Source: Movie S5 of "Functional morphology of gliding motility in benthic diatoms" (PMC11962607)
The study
Diatoms are single-celled algae with a rigid silica cell wall and no appendages. Many can glide on surfaces using the raphe, a slit in the wall. The authors film five biofilm-forming species, track single cells, and compare their movement with cell and raphe shape.

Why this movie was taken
It is the sample video for one of the five species, Seminavis robusta (strain DCG0096-0115), with no added stimulus. It opens with a title card bearing the species name and a still image of one cell, apparently a scanning electron micrograph. The later footage shows live cells as bright elongated shapes on black. The paper describes inverted light microscopy of cultures 7 to 9 days old in chambered slides, at 1 frame per second for 10 min; the movie is accelerated 50X. A clock in seconds is printed (405 s in the last usable frame). Magenta lines are not explained in the caption; they are probably the paths of tracked cells. No scale bar is seen in the two frames checked.

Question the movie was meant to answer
How do individual cells of this species move over a surface across several minutes, in path, direction and body orientation?

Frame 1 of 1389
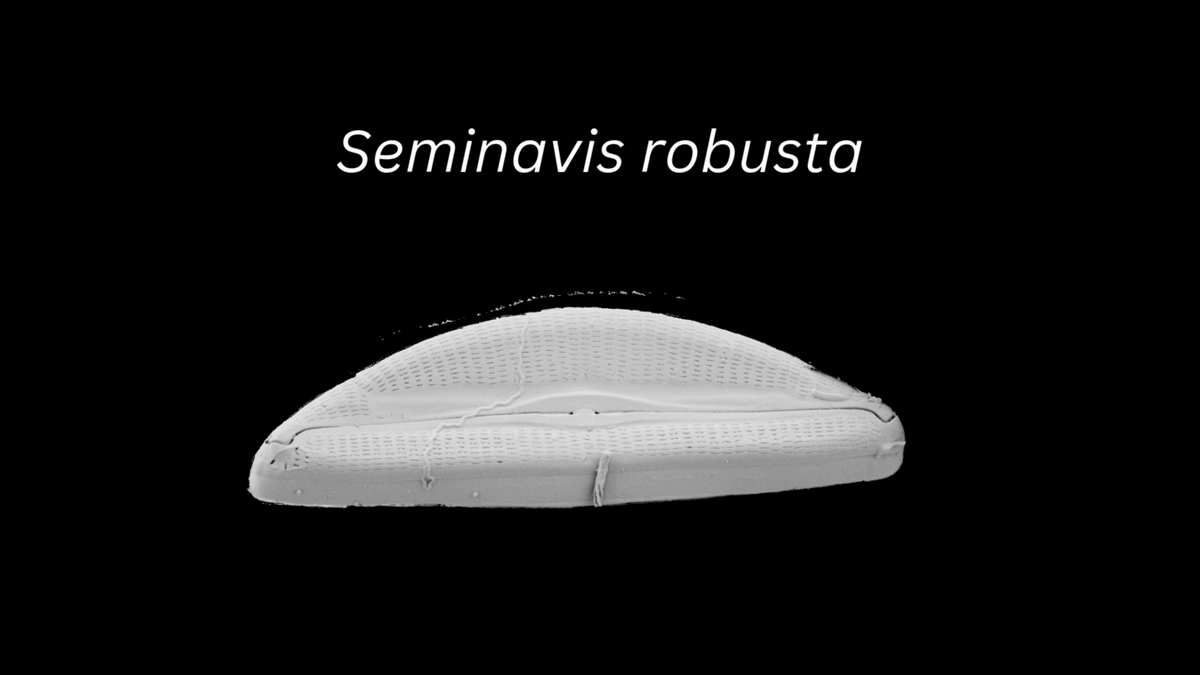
Seminavis robusta is a raphid diatom, a single cell sealed in a rigid silica wall that cannot crawl by changing shape, so its gliding machinery has to act through a slit in that wall, the raphe. This valve is half-moon shaped, with a strongly arched dorsal side and a nearly straight ventral side. Its raphe runs almost straight from pole to pole, closer to the ventral margin, and is split into two branches by a solid central nodule with a small pore-like ending on either side. Each branch bends near its pole, and rows of slit-like pores perforate the silica on both sides.

In the favoured model from other raphid diatoms, adhesive mucilage strands pass through the raphe and stick to the surface, while myosin on actin bundles beneath the slit drives them along and pushes the cell the opposite way. Reversing the drive would reverse the cell without turning it.

The experiment asks how live, unstimulated cells travel, reverse and orient. The off-centre raphe probably biases their paths, though that is untested here.

At present nothing is moving: this is a still, apparently a scanning electron micrograph, that shows wall architecture only. The thread crossing the valve could be dried mucilage or debris.

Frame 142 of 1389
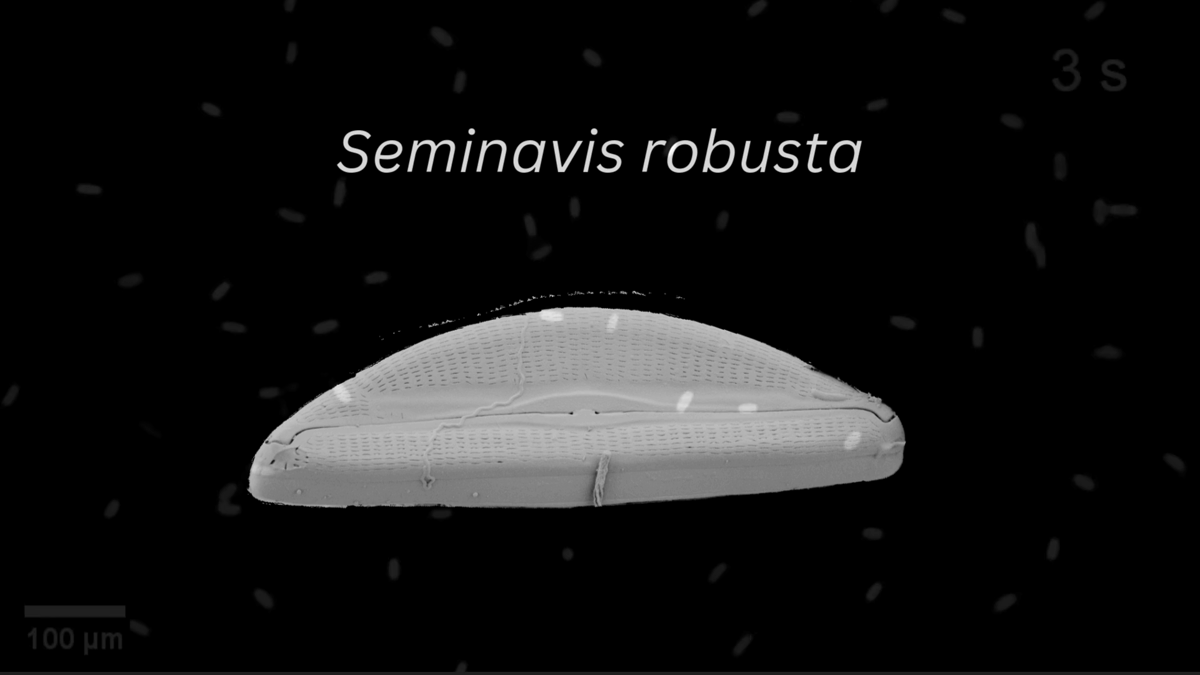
The live culture now comes into view: several dozen S. robusta cells lie scattered as a sparse population, pointing in all directions with no common heading. That is what one would expect if each cell steers itself without a shared cue, although a single moment cannot show this. Most cells sit several body lengths from their neighbours, so each has room to glide, and only a few touch end to end or side by side. Those could be chance encounters or recently divided sisters.

Against the 100 µm bar, the bright bodies are roughly 20–25 µm long. Their blunt, oval outlines do not show the half-moon valve clearly; the cells may be resting with the girdle in view, or the signal may come mainly from the cell contents.

No gliding can be judged yet. The printed clock reads 3 s, but the earlier frame held only the still valve, which is now fading into the footage, so no cell has a starting position for comparison.

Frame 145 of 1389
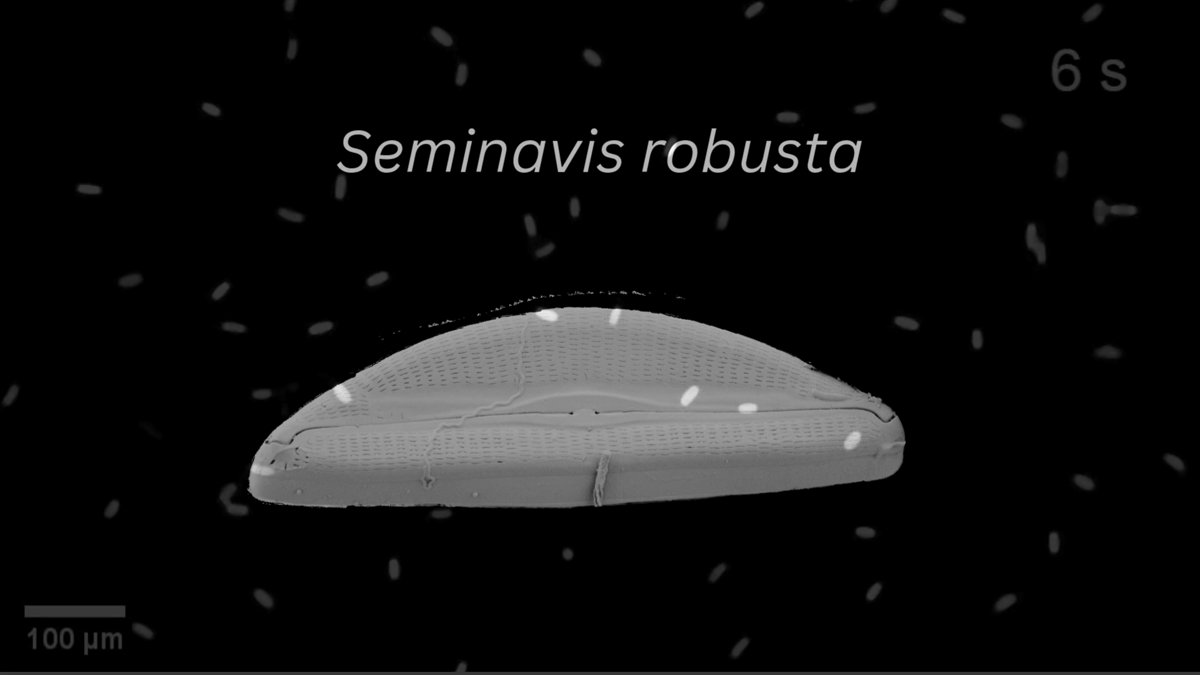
Some S. robusta cells are now clearly gliding while others stay put. In the 3 s on the clock, several cells shift by roughly 4–13 µm, up to about half a body length, or about 1–4 µm/s. Many neighbours hold their positions, so drift of the medium or stage cannot explain the motion.

The moving cells mostly advance along their own long axes: upright cells travel up or down and sideways-lying cells travel sideways, with little turning. This fits traction directed along a nearly straight raphe, although neither the adhesive strands nor the motors are visible here. Headings differ between cells, which strengthens the earlier idea that each drives itself without a shared cue.

The still cells may be pausing, lack a raphe in contact with the surface, or have opposing forces in their two raphe branches; this interval cannot separate these. It is also too short to show reversals or path curvature.

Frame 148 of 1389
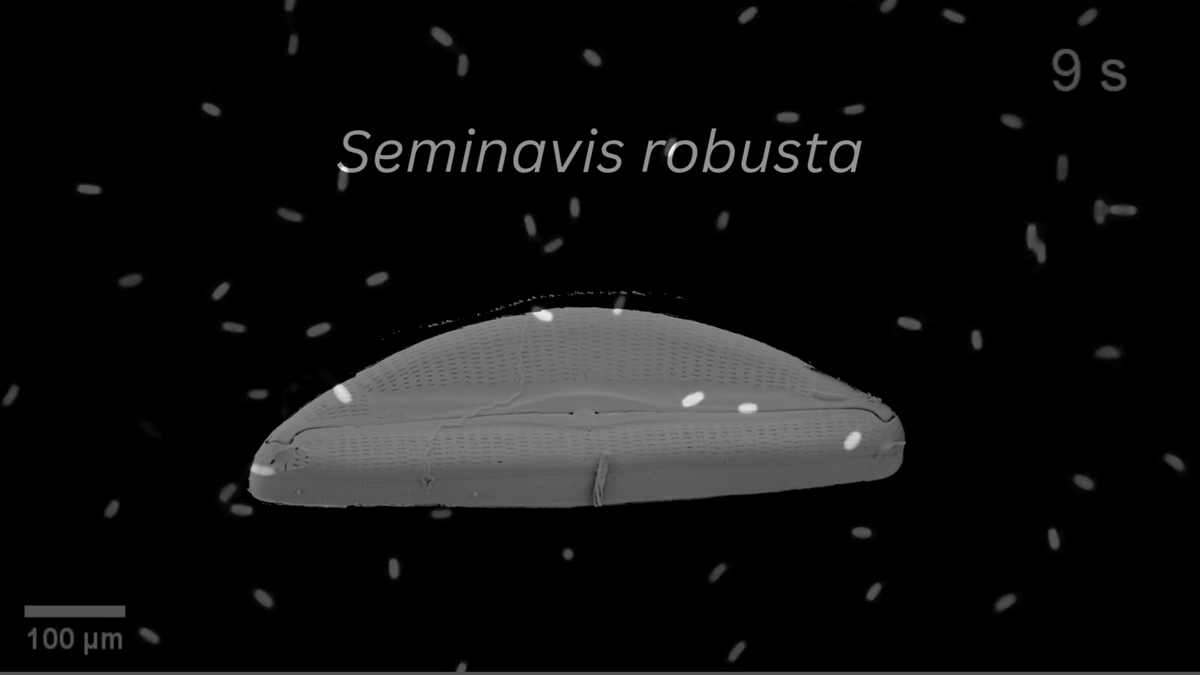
Gliding continues, and one S. robusta cell now shows that these diatoms can also turn almost in place. The cell just to the dorsal side of the still valve's raphe, beyond its central nodule, swings by roughly 20–25° in about 3 s while its midpoint shifts only a few micrometres. One pole appears to stay put as the other sweeps round, as if the cell were anchored there. In other raphid diatoms, such pivots are attributed to adhesion near one pole combined with off-axis force, or to uneven traction between the two raphe branches. Either could apply here, but the contact sites cannot be seen.

Elsewhere, several cells advance 5–11 µm, mostly along their long axes, at about 2–4 µm/s, while many neighbours remain stationary. Straight gliding and reorientation may therefore be partly separate behaviours, so my earlier "little turning" does not hold for every cell. Whether this pivot sets a new heading is not yet known.

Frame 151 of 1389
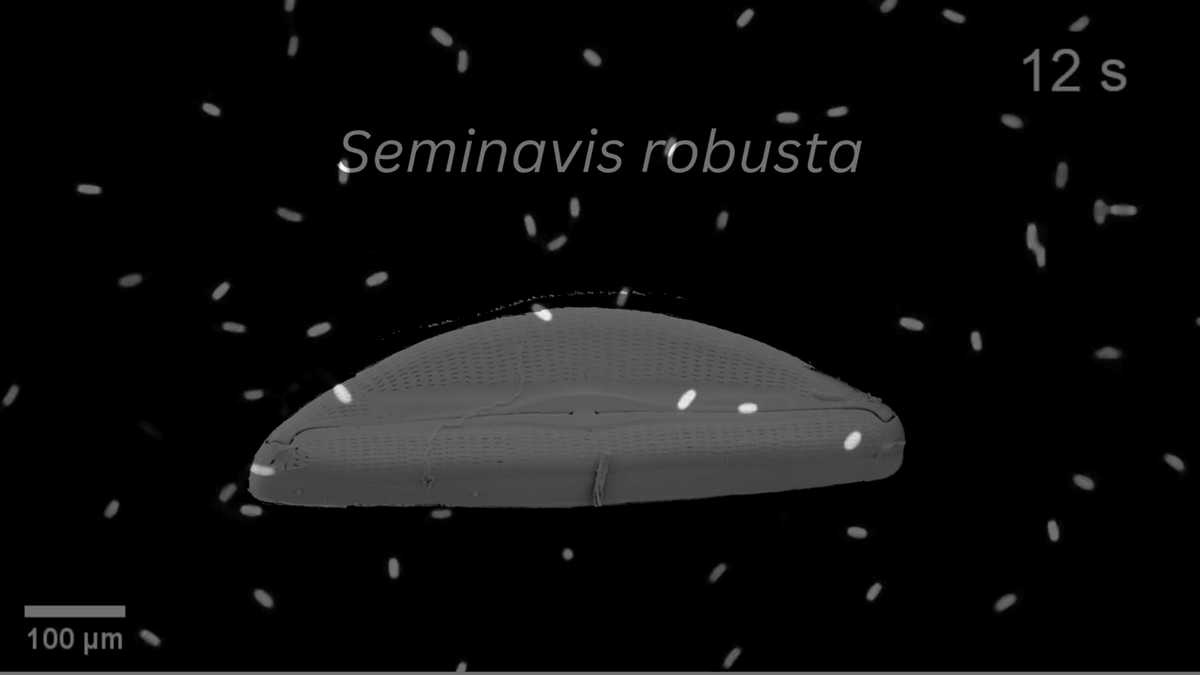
The turning cell beside the still valve's raphe now swings back. Its axis returns by roughly 25° in 3 s, almost exactly undoing the previous swing, while its midpoint shifts about 6 µm. The pivot is therefore a rocking movement, so the torque has changed sign within seconds. Both poles move this time, the one farther along the raphe about twice as much, so firm anchoring at one pole fits less well than I suggested. Unequal or off-axis traction that switches direction, perhaps with a slipping contact, is a likelier guess. The cell has not yet glided off on a new heading.

Other cells keep translating along their long axes. Most movers cover 5–11 µm, but one heading for a stationary neighbour, just past the end of the species name, advances about 15–17 µm (5–6 µm/s), so my earlier 2–4 µm/s range was too narrow. Such a spread suggests that cells differ in how much net force their raphes deliver, or in how strongly adhesion resists it. Many neighbours, including the T-shaped group near the clock, stay put; contact may hinder gliding, but cells lying alone are idle too.

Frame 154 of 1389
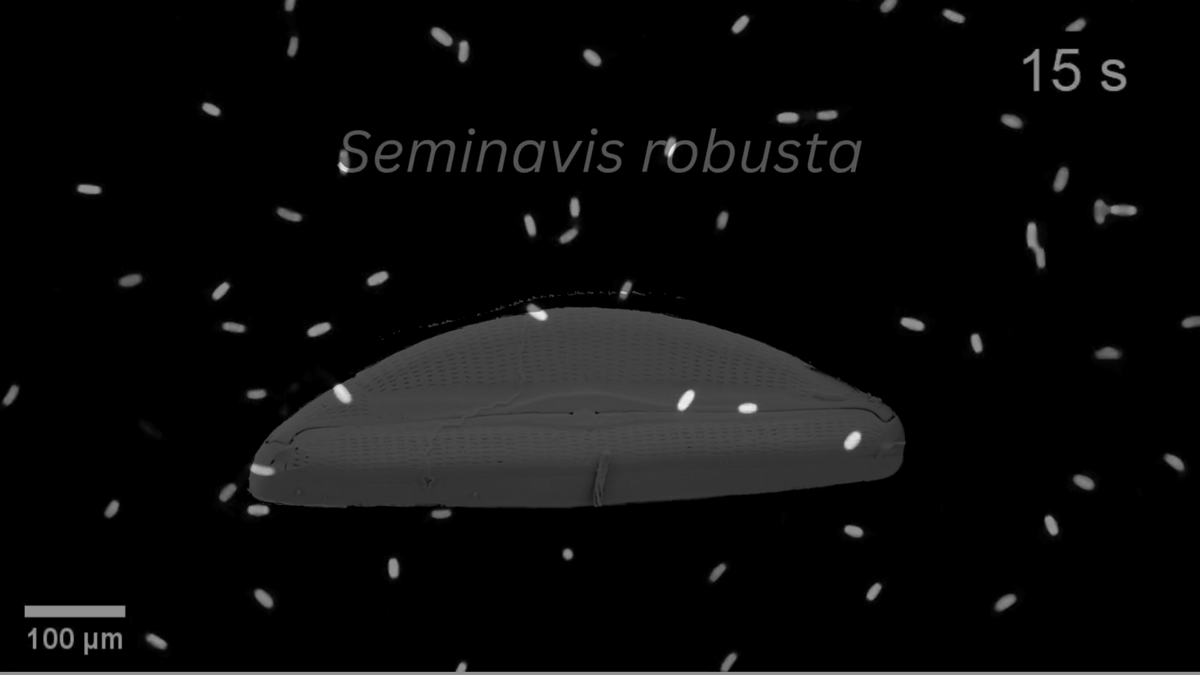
The turning cell beside the still valve's raphe has almost stopped pivoting: its long axis swings only about 4° further back in these 3 s, against roughly 25° in each of the two previous, opposite swings, and its midpoint hardly shifts. It lies close to the axis it had before it rocked and has not glided off, so the torque has probably faded or become balanced, without a net push replacing it. The turn therefore ends as a pause, at least for now.

Gliding continues elsewhere. The fast cell past the species name still heads for its stationary neighbour but covers only about 11 µm (3–4 µm/s), while its axis rotates slightly into line with it. It slows with a visible gap remaining, so collision is not the cause; fluctuating traction or adhesion is likelier, and this shows that speed varies within one cell as well as between cells. Other movers advance roughly 6–13 µm, mostly lengthwise. The T-shaped group near the clock stays put, but the two cells touching side by side below the clock slip a few micrometres lengthwise along each other, so contact has not locked them. I see no clear reversal.

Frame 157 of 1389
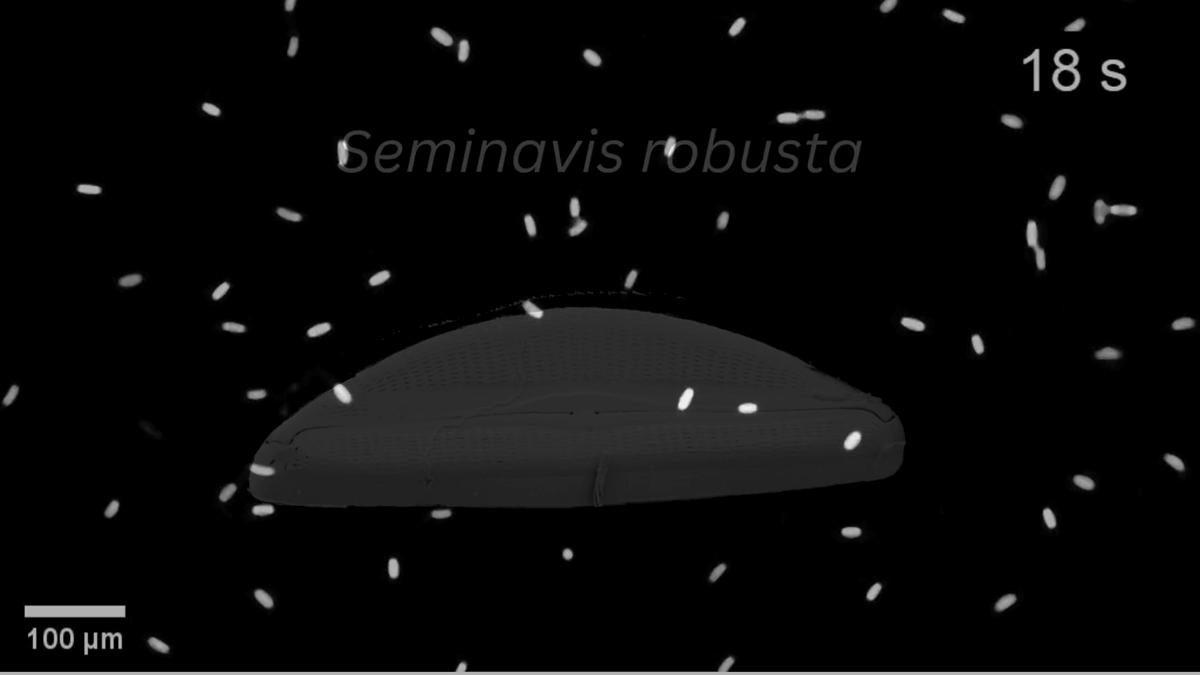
Two gliding S. robusta cells have now reached stationary neighbours. The cell past the end of the species name advances about 13 µm (4–5 µm/s) and closes its gap, so the earlier slowing was temporary. Above the dorsal margin of the still valve, another cell moves a similar distance obliquely along its own axis and meets the lower end of an upright cell. Neither neighbour visibly shifts, probably because adhesion to the surface resists the push, if contact is firm. Whether the arrivals stall, turn or reverse cannot be judged yet.

Mating cells of this species are known to use the pheromone diproline as an attractant, which draws one mating type to the other [PMC6331598]. Here a single strain is listed with no added stimulus, so chance encounters are likelier than directed approach.

The former pivoting cell swings about 8° further back and barely advances, extending its pause. Other movers still travel mostly lengthwise, while many lone cells remain idle.

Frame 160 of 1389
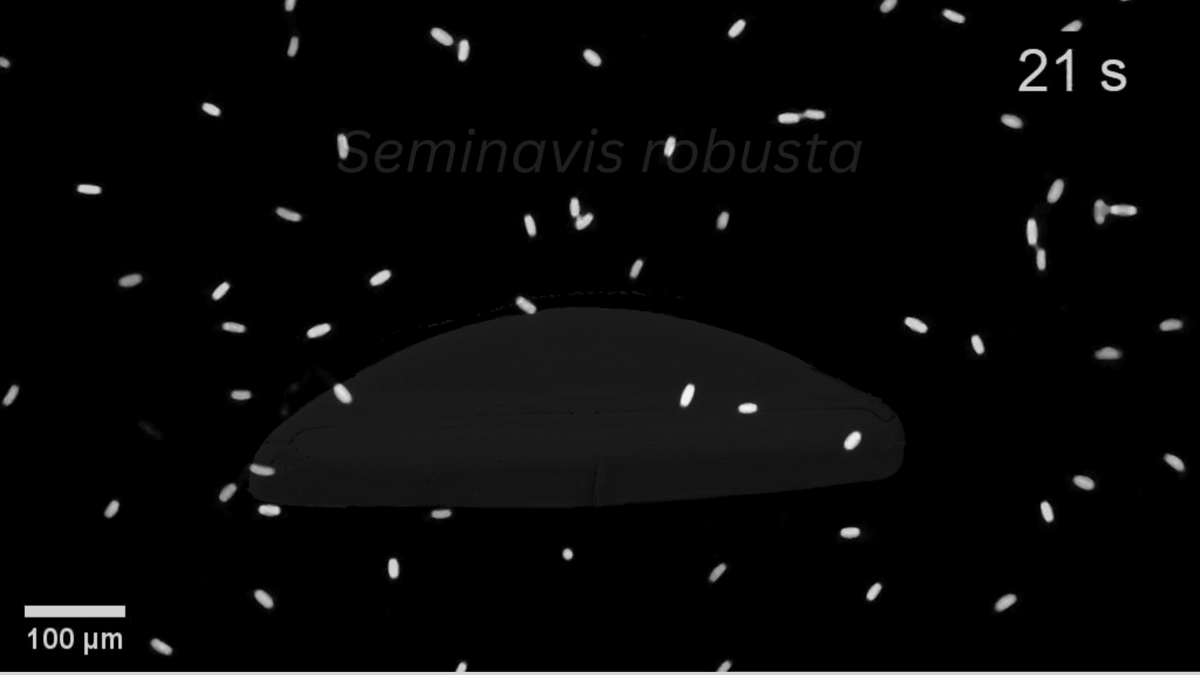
Contact with a neighbour need not stop a gliding S. robusta cell. The cell that met the upright cell's lower end, above the still valve, advances another 8 µm or so obliquely along its own axis and now lies alongside that end. The upright cell does not shift. The mover's raphe therefore probably kept its grip on the surface while the rigid walls slid past each other, or the contact was only a slight overlap in depth. The other arrival, past the species name, stays against its neighbour with almost no displacement. Its drive may have been blocked or switched off; neither arriving cell has reversed.

The former pivoting cell creeps about 4 µm along its axis, which now lies within about 10° of where it was before the cell rocked. The to-and-fro turn has therefore hardly changed its heading, and this is slow for a glide.

Lone movers still travel lengthwise: one off the valve's left shoulder covers about 15 µm (5 µm/s), while many other cells remain idle.

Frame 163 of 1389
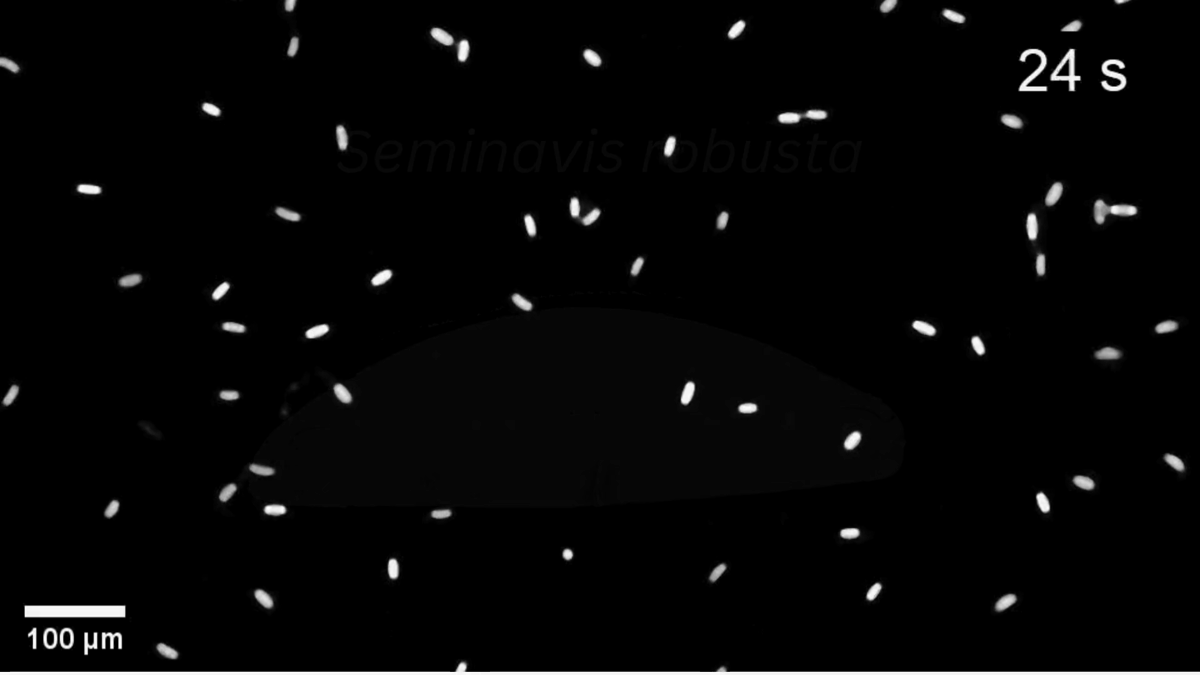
The two touching S. robusta cells below the clock, which had slipped lengthwise along each other until they lay end to end, are now drawing apart. The upper cell advances about 6 µm one way along the pair's roughly shared axis and the lower about 5 µm the other way, opening a gap. Two cells pushed by flow or stage drift would move together, so each probably drives itself through its own raphe. Contact had not locked them in place, but whether they are sisters separating or had met by chance is unknown.

The cell above the valve's dorsal margin glides another 9 µm or so obliquely, leaving only its trailing end near the upright cell. That supports my view that it is slipping past; the upright cell still does not shift. The other arrival, past the species name, remains stalled.

The former pivoting cell creeps only 2–3 µm along its axis, so full gliding has not resumed. The lone mover off the valve's left shoulder continues straight at about 4 µm/s, while many cells stay idle.

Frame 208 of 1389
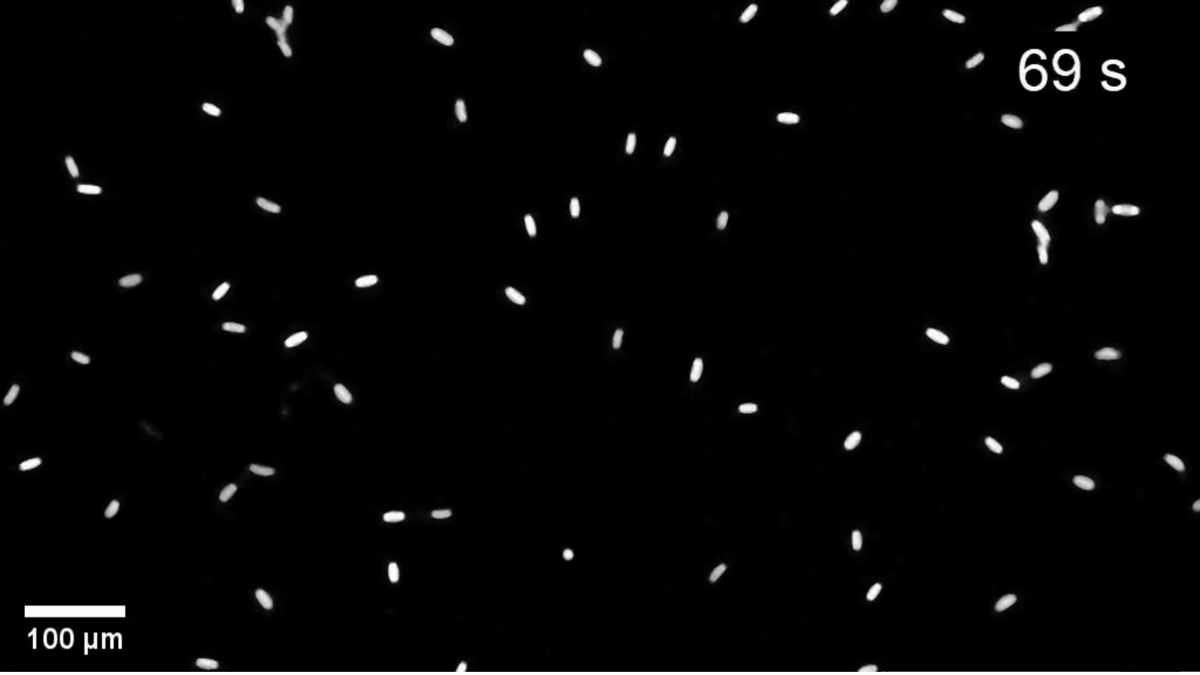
Reversal now emerges as part of this species' gliding. The arrival stalled near the end of the species name slips back about 10 µm at 27 s, presses over its neighbour again by 33 s, then backs away without turning round and departs at about 5 µm/s, its path and long axis curving together. Its pause was therefore not a lasting attachment. Reversed traction along the raphe would explain this, though the motors remain unseen.

The pair below the clock separates only temporarily: after about 45 s both cells back up, the lower by about 15 µm, and touch again by 69 s. The upper first pivots to meet a third cell.

Contact does not always trigger reversal. Further below the clock, a gliding cell passes alongside or over a stationary dim one without displacing it, then backs off about 10 µm after nearing another. The cell above the valve also clears its upright neighbour. The former pivoting cell creeps roughly 20 µm lengthwise, mostly before 45 s, then nearly stops; many others stay idle.

